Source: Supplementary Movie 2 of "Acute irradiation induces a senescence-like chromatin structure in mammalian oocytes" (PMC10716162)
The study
The authors label repetitive DNA in live, fully grown mouse oocytes (C57BL/6 x DBA/2J F1 females) held at the germinal vesicle stage, before meiosis resumes, and examine how chromatin is organized and how it responds to gamma-irradiation or maternal age.

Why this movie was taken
It is part of the basic description of chromocenters, the domains where major satellite DNA clusters. The oocyte is in the surrounded nucleolus (SN) configuration, a transcriptionally inactive state in which chromatin forms a rim around the nucleolus; no irradiation is mentioned for this movie. Injected mRNAs encode a fluorescent TALE protein that binds major satellite DNA (green) and histone H2B-RFP, which marks chromatin (red); overlap looks yellow. The nucleolus has no marker of its own. Single-panel confocal composite, 40x objective, milrinone in the medium to block meiotic resumption. Images were taken every 5 min; the printed clock runs from 0 to 120 min, although the description mentions tracking for 5 h. Scale bar 5 µm.

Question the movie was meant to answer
How do the chromocenters behave over time in an SN oocyte, relative to one another and to the nucleolus?

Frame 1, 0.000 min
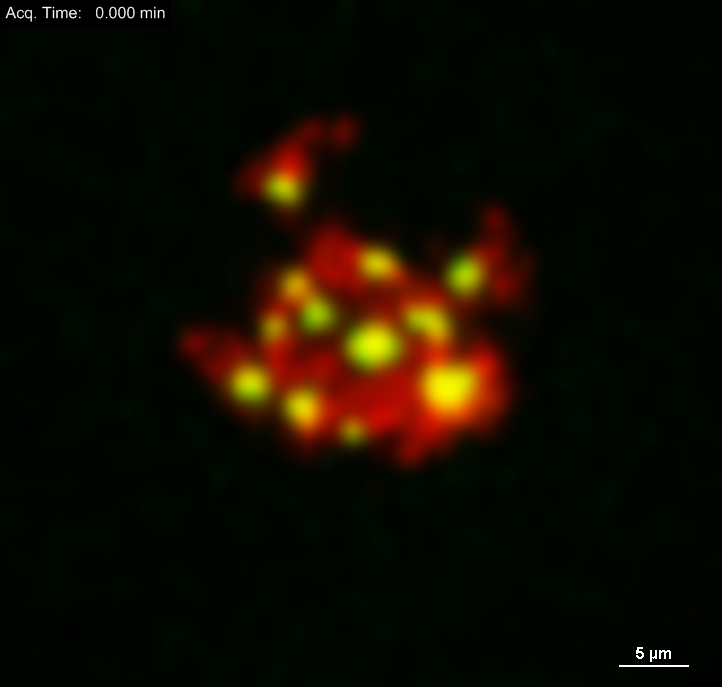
The genome of this fully grown oocyte is paused in prophase I, with milrinone keeping cAMP high so that meiosis does not resume. Mouse chromosomes carry their centromeres near one end, flanked by major satellite DNA. These blocks from different chromosomes cluster into heterochromatic chromocenters, here reported by the TALE protein, while H2B-RFP shows chromatin as a whole. In the SN state transcription is silent and chromatin condenses around the nucleolus, which probably offers a surface where chromocenters can gather. The movie asks whether they hold their places there, move, fuse or separate.

At the start, most chromatin forms one compact mass roughly 18 µm across, carrying about a dozen TALE foci. That is fewer than the 20 bivalents of a mouse oocyte, as expected if several share a chromocenter, although foci out of view could be missed. Two foci are much larger than the rest, perhaps from earlier fusions, and one slightly elongated focus could be two touching domains. A few chromatin strands reach away from the mass, each with a chromocenter at or near its base, and one such cluster looks detached. H2B already forms a rim, falling to about half the rim level in the dimmest parts of the interior, probably where the unmarked nucleolus lies; one of the two largest chromocenters sits within this dim area, so it probably rests on the nucleolar face.

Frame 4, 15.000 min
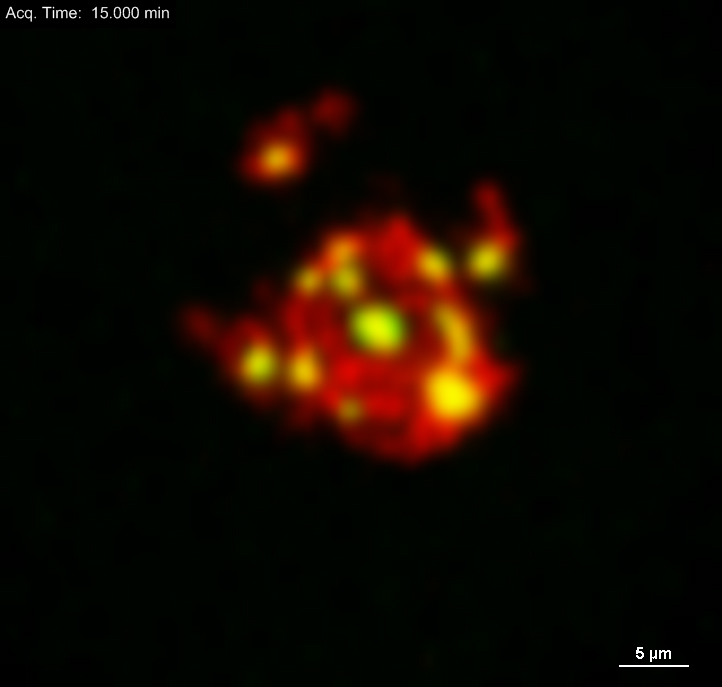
The chromatin rim turns clockwise around the nucleolus while its chromocenters keep their identities: the same dozen TALE foci can be followed, with no lasting fusion or split. Six rim foci together turn about 20°, most of it by 10 min, and each stays within about 0.5 µm of where a rigid turn would carry it. Those along the upper half travel up to about 4 µm, whereas the largest rim focus barely moves because a shared drift of nearly 2 µm offsets its turn. The rim therefore behaves almost as one shell, either with the nucleolus or over it.

A smaller chromocenter met the big central one by 5 min, remained overlapped at 10 min, and is separate again by 15 min. They either touched briefly without merging or crossed at different depths. The elongated domain rounded up, then stretched along the rim, so it may be deformable heterochromatin or two foci seen from changing angles.

The outlying chromatin does not follow. The detached cluster moves farther away and the right outlying chromocenter ends about 3 µm from where the turn would have taken it, so the whole nucleus is not simply rotating. They are probably tethered elsewhere, perhaps at the nuclear envelope.

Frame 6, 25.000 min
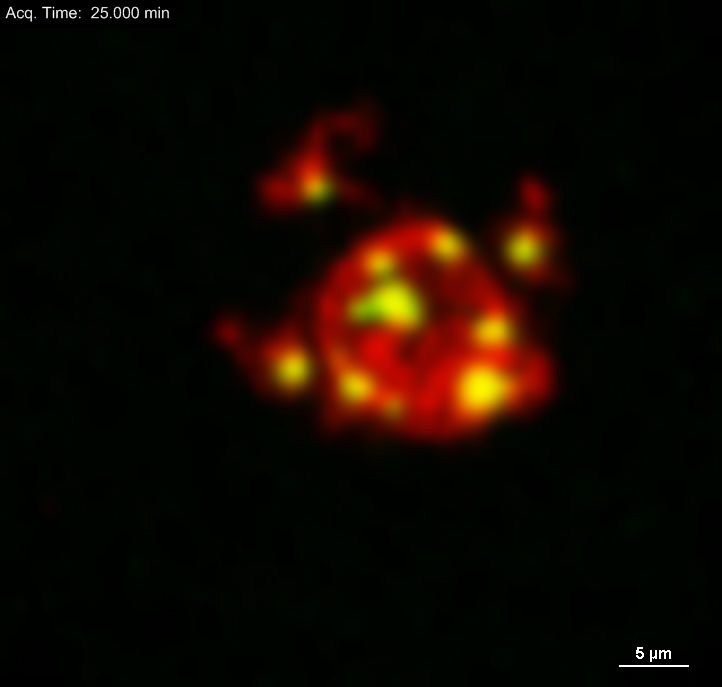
A smaller chromocenter has met the large one on the nucleolar face again: they were about 4 µm apart at 15 min, touched by 20 min and remain joined in a lobed profile at 25 min. The lobe still reads as distinct, so this may be clustering, early fusion or overlap in depth; the last such contact did not last.

The rim reverses, turning back about 8° counterclockwise by 20 min. H2B still marks a smooth rim around a dimmer interior, as expected of chromatin wrapping the nucleolus. The elongated domain has become compact, and one small rim focus is no longer resolved, perhaps turned out of view or merged. A faint TALE focus appears just above the lower-left rim domain.

After 20 min nearly everything, including outlying clusters, shifts 2.5 µm or more together, so this is nuclear or whole-oocyte drift. Beyond it, left-rim chromocenters move over 1 µm away from their outer neighbour. The detached cluster comes about 2 µm nearer the chromatin rim by 20 min and gives a little back by 25 min, while a faint strand points toward it, weakening my suggestion of a fixed envelope tether.

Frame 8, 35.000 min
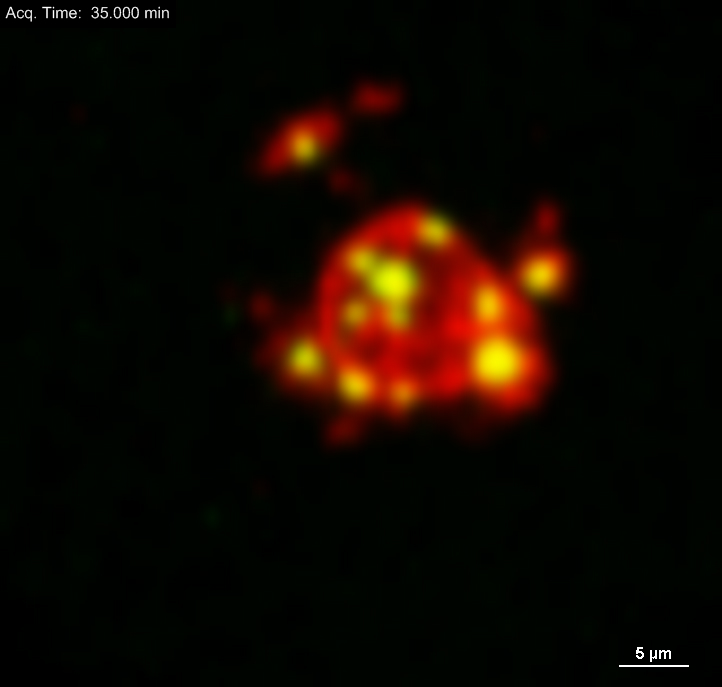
The chromocenters keep rearranging their contacts without clear fusion. The lobe against the large chromocenter on the nucleolar face has apparently come away by 30 min, leaving a small TALE focus about 3.5 µm off, while another lobe appears beneath. A second neighbour is joined to the large domain by a TALE bridge at 30 min, and the two still touch at 35 min. About a dozen foci are resolved again, so the earlier joining was probably contact or overlap, though 5-min gaps leave identities uncertain.

The rim chromocenters turn about 10° further counterclockwise by 30 min and then pause, which brings the rim back close to its starting orientation. The largest and its neighbour rise about 2 µm together, still 4 µm apart; a lower-left rim focus appears to stay put only because a shared drift of about 1 µm offsets its turn. Foci depart from one rigid turn by up to 0.7 µm, so this looks like back-and-forth turning of perinucleolar chromatin with slight local slack, rather than steady rotation.

Outlying clusters behave more independently: the right one moves against this turn, and the detached one retreats about 2 µm from its nearest rim focus, reversing its earlier approach. They are probably loosely tethered.

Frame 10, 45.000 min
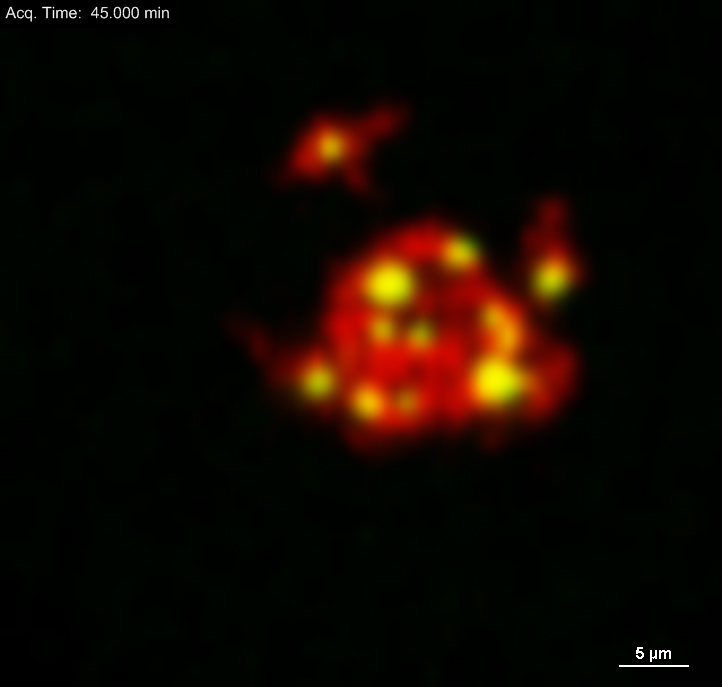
The chromocenters touch and part within minutes. The left outlying chromocenter and its nearest rim neighbour close from about 4 to 2 µm by 40 min, then return to about 4 µm. Satellite domains can therefore meet without committing to fusion, though overlap in depth could look similar.

Around the large chromocenter on the nucleolar face, the bridged neighbour is about 5 µm away at 40 min while another lobe extends sideways. By 45 min the large domain is compact and round, with two small foci beneath it. The upper-left neighbour is no longer resolved; it may have fused or moved out of view. The right rim domain stretches into an arc toward the largest chromocenter, probably deforming or resolving into two foci.

Neighbours move unequally, favouring local sliding over rigid rotation. H2B now links the detached cluster to a previously separate patch, suggesting continuous chromatin partly hidden by focus, but no strand clearly reaches the rim.

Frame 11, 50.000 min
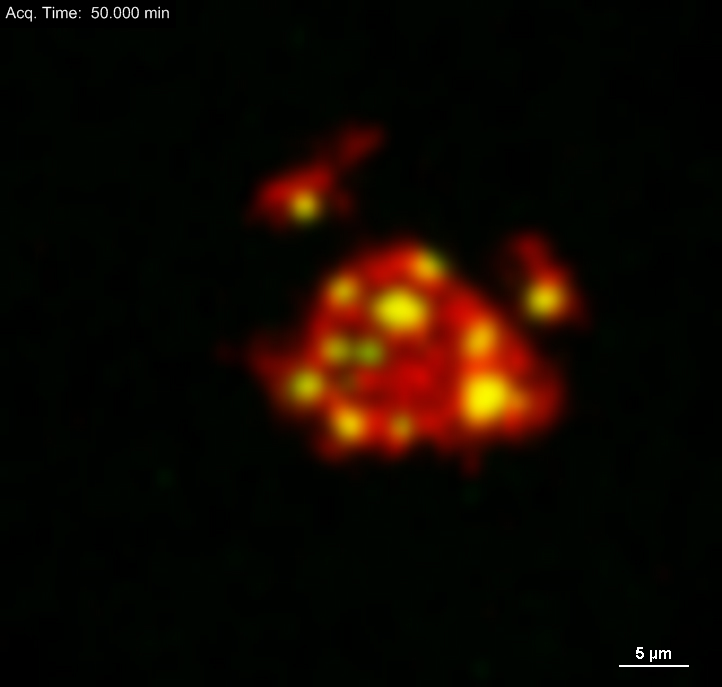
The chromocenters again rearrange without clear fusion. A TALE focus reappears on the upper-left rim, about 4 µm from the large domain on the nucleolar face, where one went missing by 45 min. If it is the same domain, my suggested fusion is less likely than contact or a temporary move out of view. The large domain has become oval, so it may have deformed or just released a neighbour.

Beyond a common drift of roughly 1.8 µm, this domain moves about 2 µm toward the right rim while the two small foci beneath it shift some 2 µm toward the left rim, keeping close together. The rim meanwhile turns about 6° counterclockwise, the wrong way to carry the large domain along, which supports local sliding or tilting of chromatin around the nucleolus.

The right-hand arc has drawn into a compact oval, still about 4 µm from the largest chromocenter, so its stretching did not lead to a merger. On the outer side of that largest chromocenter a faint TALE focus now projects, about 2.3 µm from its centre; it could be a small domain splitting off or one emerging from behind. The detached cluster swings back about 3 µm toward the rim relative to the mass, consistent with a loose tether.

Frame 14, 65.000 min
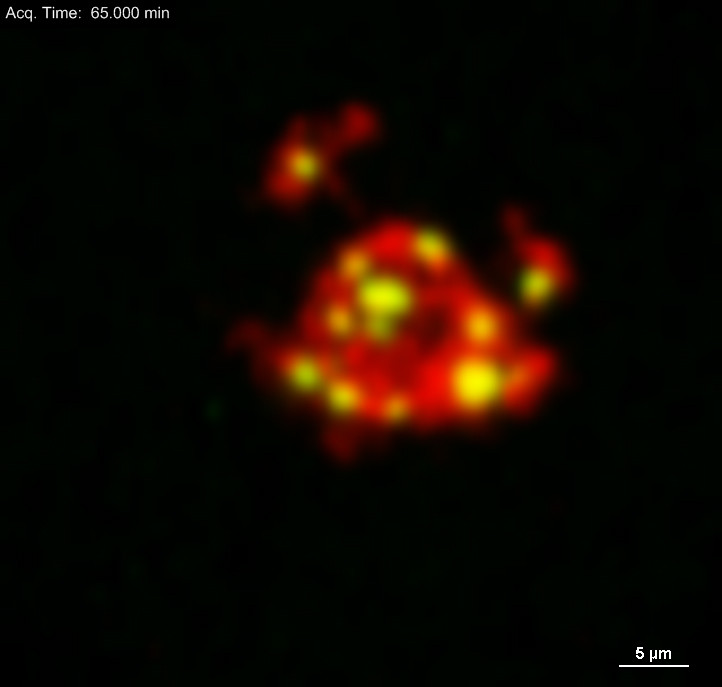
The large chromocenter on the nucleolar face exchanges contacts without lasting fusion. Its upper-left neighbour, about 4 µm away at 50 min, is joined to it as a lobe at 55 and 60 min and resolved again about 3 µm away at 65 min. The lobe keeps weaker TALE signal relative to H2B, so the two domains probably never mixed. This further weakens my suggestion that they had fused by 45 min, although overlap in depth could look similar. As that neighbour separates, one of the two small foci beneath closes from about 4 to 2 µm and touches the large domain, while its partner lags.

The faint focus beside the largest rim chromocenter moves out from 2.3 to about 3 µm from its centre by 55 min and stays there, joined by a weak TALE bridge, so a small satellite domain is partly separated but still held close. The right rim domain stretches again toward the largest chromocenter at 55 min, then becomes compact, still about 4 µm away. It is probably deformable heterochromatin or two closely packed foci.

Beyond roughly 1 µm of common drift, the detached cluster retreats over 1 µm, mostly after 60 min. A faint H2B strand extends from it almost to the rim, better evidence of a chromatin tether.

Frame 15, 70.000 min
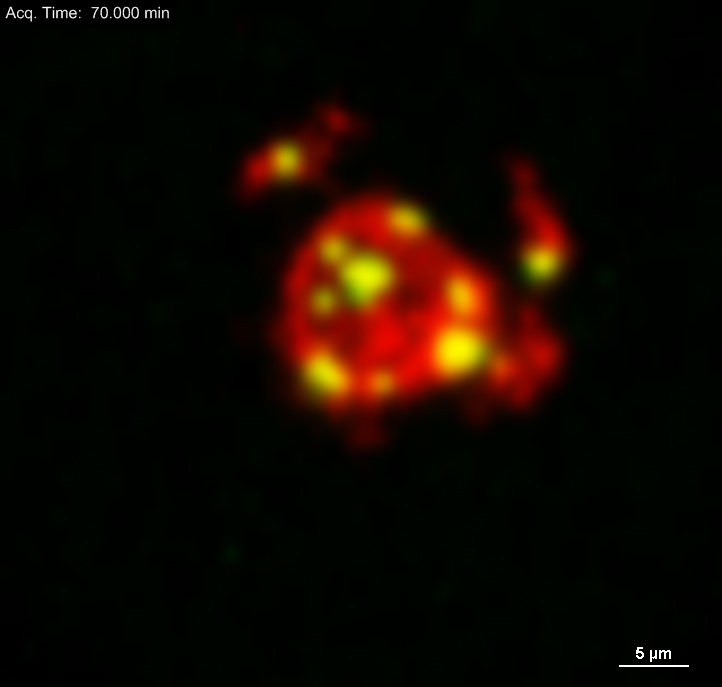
Two chromocenters at the lower-left rim come together. They were about 3 µm apart at 65 min and now form one TALE domain, elongated along the line that joined them. The outer one moved inward against the common drift while the chromatin tail beside it faded from view, so it was probably drawn onto the nucleolar surface. One frame cannot separate fusion from tight contact or overlap in depth, and earlier joinings have come apart.

The rest of the mass moves more coherently than before. Beyond a shared drift of about 2 µm, the large chromocenter on the nucleolar face keeps its spacing to its two left-hand neighbours, and the right rim domain stays about 4 µm from the largest chromocenter. The lobe beneath the large domain has drawn closer and now blends into its outline. The faint focus beside the largest chromocenter keeps its distance of about 3 µm but swings around it by some 30°, as a tethered domain would.

Outlying chromatin does not follow this shared motion: the detached cluster ends about 1 µm nearer the rim, while the right chromocenter moves over 1 µm away, its H2B strand extended, as loosely tethered chromatin would.

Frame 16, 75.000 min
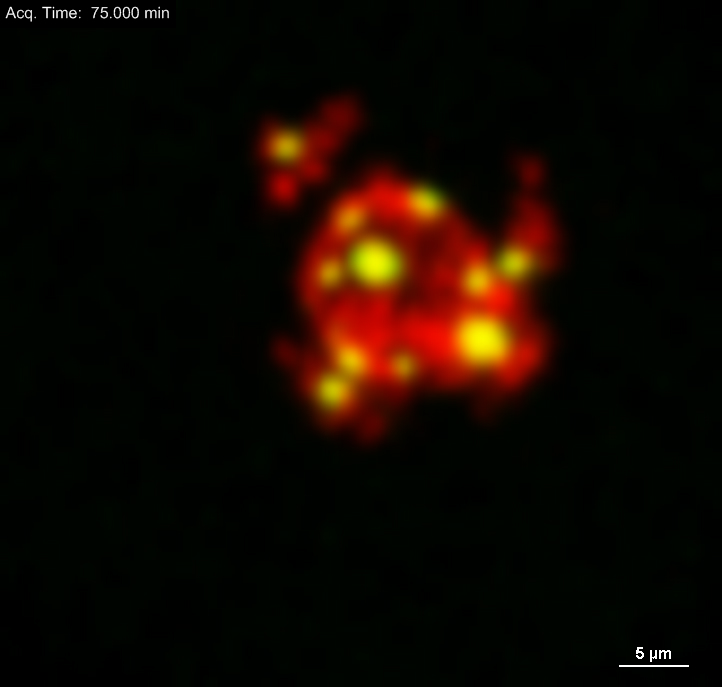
The lower-left pair has come apart, so the joining at 70 min was contact or overlap in depth rather than fusion. Two TALE domains now lie about 2.5 µm apart, the outer one displaced from the rim. The chromatin tail beside it is visible again, so my idea that it had been drawn onto the nucleolar surface looks wrong; it probably swung through a different depth and back. The pair's axis has also turned, which suggests pivoting of loosely held chromatin.

The right outlying chromocenter reverses even more strongly: it moves against the common drift of roughly 1.5 µm and closes from about 6 to 3 µm from the right rim domain, its strand trailing behind. It is now beside the rim, but the two foci remain distinct.

The large chromocenter on the nucleolar face has become round, its lower lobe merged or hidden, while its upper-left neighbour moves slightly away. The largest rim chromocenter remains about 4 µm from the right rim domain, and the faint focus beside it is no longer resolved; it has either rejoined the large domain or moved out of view.

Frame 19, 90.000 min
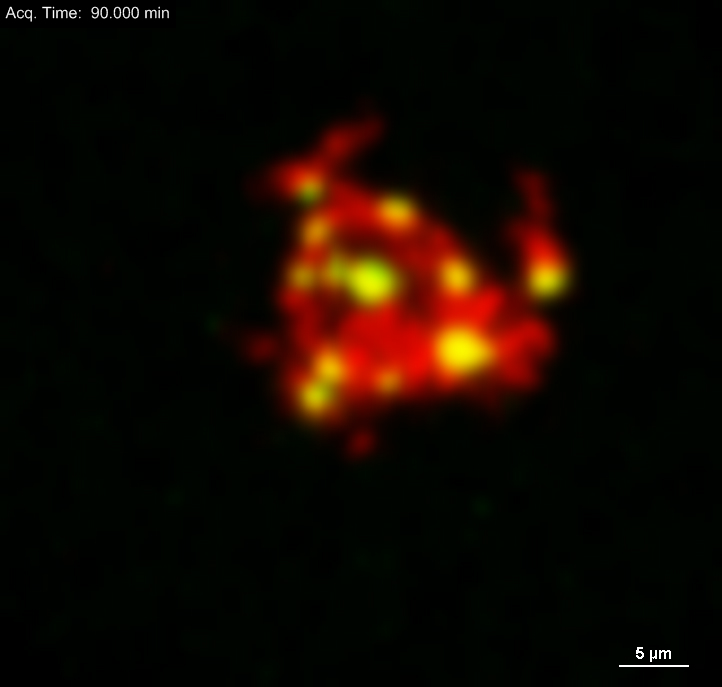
The chromocenters still make contact without committing to fusion. A TALE lobe emerges beneath the large chromocenter on the nucleolar face by 80 min, then apparently swings around its left side, ending as a small focus 2.5 to 3 µm from its centre. The lobe noted as merged or hidden at 75 min was therefore probably hidden or in close contact. Meanwhile, the gap to both left-rim neighbours widens by about 1.5 µm, again favouring local sliding or tilting over rigid rotation. The lower-left pair joins at 80 min, parts by 85 min and pivots again, its outlines nearly touching at 90 min. The largest rim chromocenter regains its outer lobe at 80 min and, more weakly, at 90 min, so its small satellite had probably not merged for good.

The detached cluster closes from about 7 to 3 µm from the nearest rim chromocenter, mostly after 80 min, and its H2B signal now meets the rim. It may be docking on perinucleolar chromatin, although earlier approaches reversed. The right outlying chromocenter has already rebounded to about 6 µm by 80 min, briefly returned to 5 µm and moved away again, so proximity alone did not hold it.

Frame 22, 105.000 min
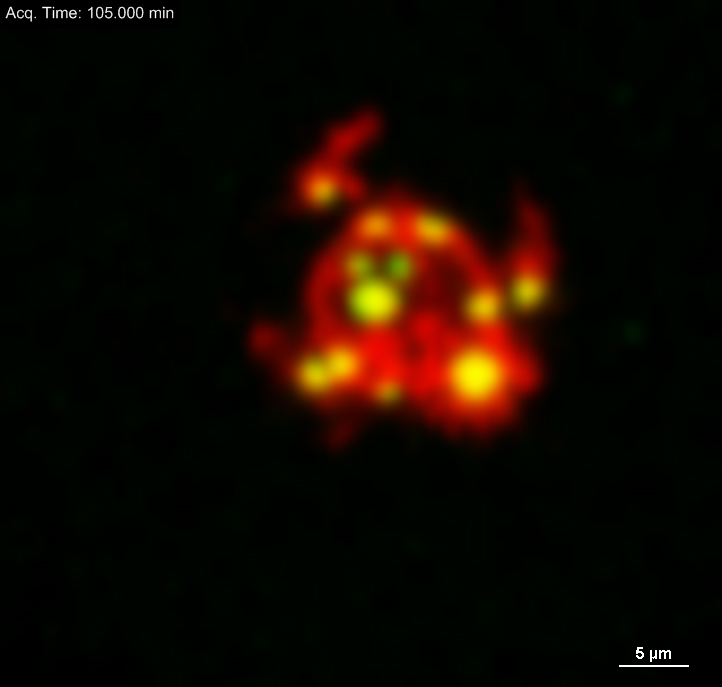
The rim chromocenters make another partial clockwise turn, about 15° and most of it by 100 min, while those on the nucleolar face pivot around one another. The upper-left rim domain travels farthest, nearly 3 µm beyond a shared drift of about 2 µm, and its gap to the top rim domain narrows from about 6 to 4 µm only after 100 min. The right rim domain moves down with the largest chromocenter, their spacing little changed, so slack varies locally. The large face domain lags about 2 µm behind the turn, so it slides or tilts relative to the rim.

A small focus separates from the large face domain by 95 min, joins it as a lobe at 100 min and is apart again by 105 min. Two small foci now sit above that domain, probably this one and the left-rim focus swung through nearly 90° in 5 min. Tilting of the chromatin shell, seen as a clear H2B arc around a dim interior, could contribute.

My docking suggestion looks wrong: the detached cluster retreats to about 6 µm by 100 min, then returns to 4.5 µm. The right outlying chromocenter comes within about 4 µm of the right rim domain by 95 min and stays close, still distinct.

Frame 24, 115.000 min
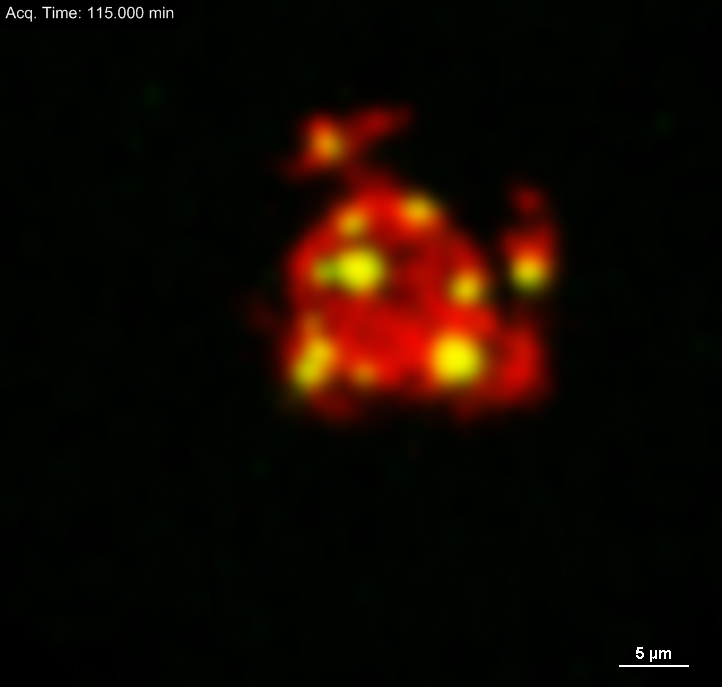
The rim chromocenters now hold together while those on the nucleolar face rearrange. Beyond a drift of about 1.5 µm per step, the largest chromocenter keeps its spacing to the right, top and bottom rim domains, but the large face domain moves toward the upper-left rim by 110 min, their gap narrowing from about 5.5 to 3.5 µm, then holding. With almost no rim turning, local sliding seems likelier than in-plane rotation, though tilt could contribute.

Both small foci close on that domain by 110 min, giving a lobed profile. By 115 min one projects as a bridged lobe whose TALE-to-H2B balance resembles the large domain's and exceeds that of the rim domains; the other is unresolved, so fusion, contact and overlap in depth remain possible. The lower-left pair joins and pivots again, and the faint third focus seen beside it on and off since 25 min becomes clearer.

Both outlying chromocenters retreat by over 1 µm by 110 min, then hold, so the right one's recent proximity was temporary too. The H2B link to the detached cluster is nearly lost at 110 min and restored by 115 min although the chromocenter stays about 6 µm off, supporting a tether.

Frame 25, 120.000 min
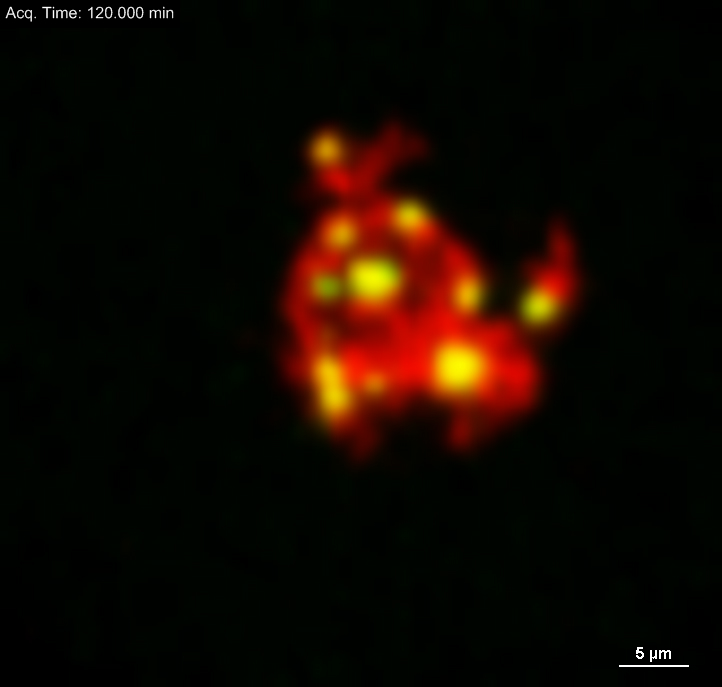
The chromocenters end the movie still trading contacts without lasting fusion. The lobe bridged to the large face domain at 115 min comes away as a separate TALE focus, with centres about 3.5 µm apart, so overlap or contact is likelier than fusion for this one. The other small focus stays unresolved: the large domain is slightly oval but shows no distinct shoulder, so it may have merged, lie at another depth or overlap the freed focus.

Beyond a drift of about 0.5 µm, the upper rim domains shift leftward and the bottom one rightward by up to 1 µm, and the lower-left pair moves further as it pivots. This is a counterclockwise turn of about 5° with little local slack, since the largest and right rim domains stay nearly in step.

H2B now bridges the detached cluster to the rim as firmly as at 90 min, though its chromocenter stays about 6 µm from the nearest rim domain, good support for a chromatin tether. About a dozen foci remain, as at the start: over two hours, contacts are mobile, but chromocenter organization around the nucleolus largely persists.

